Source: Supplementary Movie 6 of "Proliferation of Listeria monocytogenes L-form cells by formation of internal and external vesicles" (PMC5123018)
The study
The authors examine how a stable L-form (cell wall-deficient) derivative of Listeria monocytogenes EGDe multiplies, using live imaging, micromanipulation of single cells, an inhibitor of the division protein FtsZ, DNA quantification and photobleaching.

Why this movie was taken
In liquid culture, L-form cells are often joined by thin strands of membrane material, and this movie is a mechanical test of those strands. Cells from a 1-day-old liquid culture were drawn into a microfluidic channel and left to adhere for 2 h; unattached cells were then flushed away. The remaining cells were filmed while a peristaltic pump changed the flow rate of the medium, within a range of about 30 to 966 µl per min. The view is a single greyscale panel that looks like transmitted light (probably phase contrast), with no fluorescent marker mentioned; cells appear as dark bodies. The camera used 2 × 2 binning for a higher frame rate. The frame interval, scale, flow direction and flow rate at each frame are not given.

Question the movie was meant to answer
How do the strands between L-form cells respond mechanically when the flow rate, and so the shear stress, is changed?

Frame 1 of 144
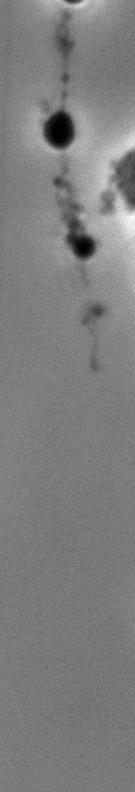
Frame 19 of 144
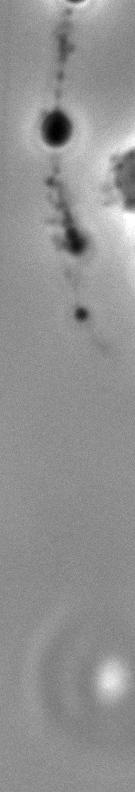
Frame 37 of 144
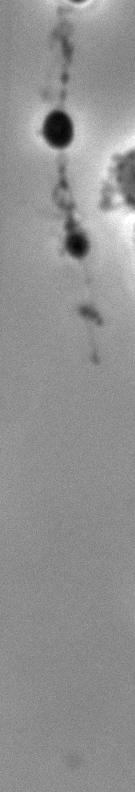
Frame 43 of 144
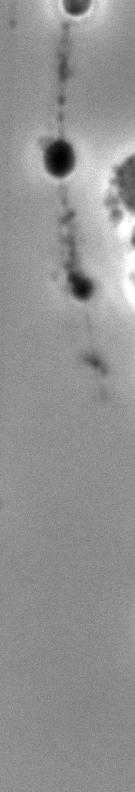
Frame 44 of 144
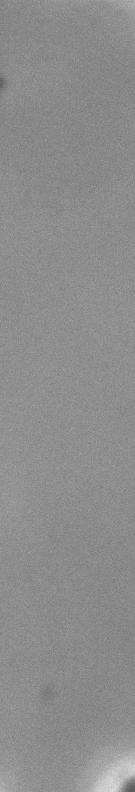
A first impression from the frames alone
The first link becomes longer at the same second-link length: history-dependent softening or creep. Seen in frames: when the second link serves as a rough internal load gauge, the first link is not a fixed function of load. With the second link near its starting length, the first is about 1.5 times longer or more at frame 144 than at frame 1. With the second link at nearly the same stretched length, the first grows by about a third from frame 58 to frame 119. Inference: this weakens the summary's conclusion that residual drag alone explains the final inequality. The near-complete shortening reported around frame 67 argues against irreversible creep, so repeated loading may unlock membrane reserve and make the next extension easier, a reversible softening. Alternatively, the flow rate rises and the second link is already at its limit.

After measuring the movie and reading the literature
One stretched L-form strand stays longer afterwards
In one chain of wall-less bacteria, one membrane strand settled about 1.6 times longer after repeated pulls by flowing medium, although the next strand, used as an uncalibrated load gauge, was back at its starting length; whether the load on the first strand was truly equal is not settled.

What cannot be tested comes first. Flow is not logged, force is not measured, and only one chain is filmed. Claims here cover one strand.

Wall-less Listeria cells in this chain are joined by thin membrane strands and pulled by flow. The first reader used the second strand as a load gauge and said the first is not a fixed function of load.

The low-load observation holds. The first link is 141 px in frames 1-39 and 225 px in frames 133-144, with the second at 115 px in both. All 39 early readings lie below all 12 late ones, and a separate edge-to-edge measurement agrees. The third link also matches, 75 and 71 px. The late length has settled.

Is load really equal? Sideways jitter on the second link says similar, late/early 1.2 (0.5-2.8). On the first link it leans the other way, 1.8 (1.0-3.9). A nearby cluster, present early only, might have shielded the large cell. I therefore give unequal load about 30%.

The high-load claim is weaker. At frames 58 and 119 the first link is 245 and 308 px with the second at 142 and 145 px. But the second link has saturated: the first lengthens within one plateau while the second stays flat or shrinks.

Across ramps, with the second link at 123-129 px, the first is about 165, then 209, 253-277 and 276 px, and 251-259 px on unloading. Most of the change follows the first strong pull.

Reversible softening is not shown. The short first link near frame 67 is slack strand, seen as out-of-focus arcs and crumples; end-to-end distance then says nothing about material length. The strand also changes appearance, from clump and beads to a smoother line, though focus affects this. Conditioning by the first stretch is my preferred reading, about 50%; opening of folds or membrane inflow is inferred.

The source paper partly contains this. Text and Fig. 5b give 0.3, 28 and 2.2 um at 30, 960 and 30 ul/min, described as reversal. The beaded chain below that strand is not longer afterwards, by eye. The pictured chain does not look like the posted movie. The supplement adds no mechanics.

Hysteresis and softening of pulled membrane are known in mammalian cells. What remains new is a single, uncalibrated bacterial case. Repeated identical, logged steps on several chains would decide it.

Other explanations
(1) Load on link 1 is higher late: higher flow under-reported by L2 and L3, or early shielding of the large cell by a neighbouring cluster in frames 1-43. FOR: link 1 jitter 1.77 (1.00-3.86); neighbour gone later; flow unlogged. AGAINST: L2 and L3 match; L2 at 115 px is mid-range (67 to 148), not saturated; L1 at matched L2 still differs between later cycles after the neighbour has left (209 at frame 70, 253-277 at 93-96). About 30%. For frames 58 against 119 alone, higher flow with L2 saturated is as good as softening.

(2) Slow viscoelastic relaxation not yet finished. FOR: L1 creeps at constant L2. AGAINST: asymptote 225 px, tau about 4 frames, residual slope -0.19 px per frame. Only a much slower second process fits. About 10%.

(3) L2 itself stiffened or rearranged. FOR: its plateau differs between cycles, about 143 against 130 px. AGAINST: L3 and small-cell jitter agree in the low states. About 8%.

(4) Misidentified anchor cell. AGAINST: ring followed into view in frames 46-50; two methods agree. About 2%.

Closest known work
Nearest: PMC5123018 (source, opened): residual of 2.2 against 0.3 um at equal stated flow in one strand. What is left as new: matched-link comparison, cycle-to-cycle shift, and change from clump and beads to a smoother line, in one chain.
PMC3579816 (opened, passages): HEK cell protrusions pulled by optical trap show force-length hysteresis and force relaxation, attributed to membrane-cytoskeleton bond breakage and lipid inflow. Same: history matters for pulled membrane. Differs: mammalian cytoskeleton, new protrusions, measured force.
PMC8230032 (opened, passages): review of neutrophil tethers under flow, viscoelastic, with elasticity decaying on pulling and reduced retraction. Same: drag-loaded tethers that soften. Differs: cell type, no pre-existing beaded strand.
PMC3211838 (opened, passages): lipid nanotubes between vesicles, radius depends on length and tension; no repeated loading seen in the passages read.
PMC4928115 (not opened, abstract only): neutrophil tethers and slings.

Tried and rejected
Ring templates mis-locked in some frames (e.g. 93, 106, 112, 129, 131; about +10-14 px near 113-120), found by montage and overlay. Frames 129 and 131 were left out of the L1 fit; frames 90, 106 and 108 in checks are wrong detections, not used.
Total darkness of link 1 as membrane mass: rises with length, but halo and neighbour brightness corrupt the early background.
Absolute force from jitter: no scale or exposure, so ratios only; the link 1 ratio goes against equal load.
L3 in ramps: too few detections.
Bead-by-bead strain: bead identity across slack periods is ambiguous.
Jumps at frames 44, 65, 86, 107, exactly 21 frames apart, look like pump stops or recording blocks (inference).
Searches returned nothing closer for repeated pulling of L-form or bacterial strands.

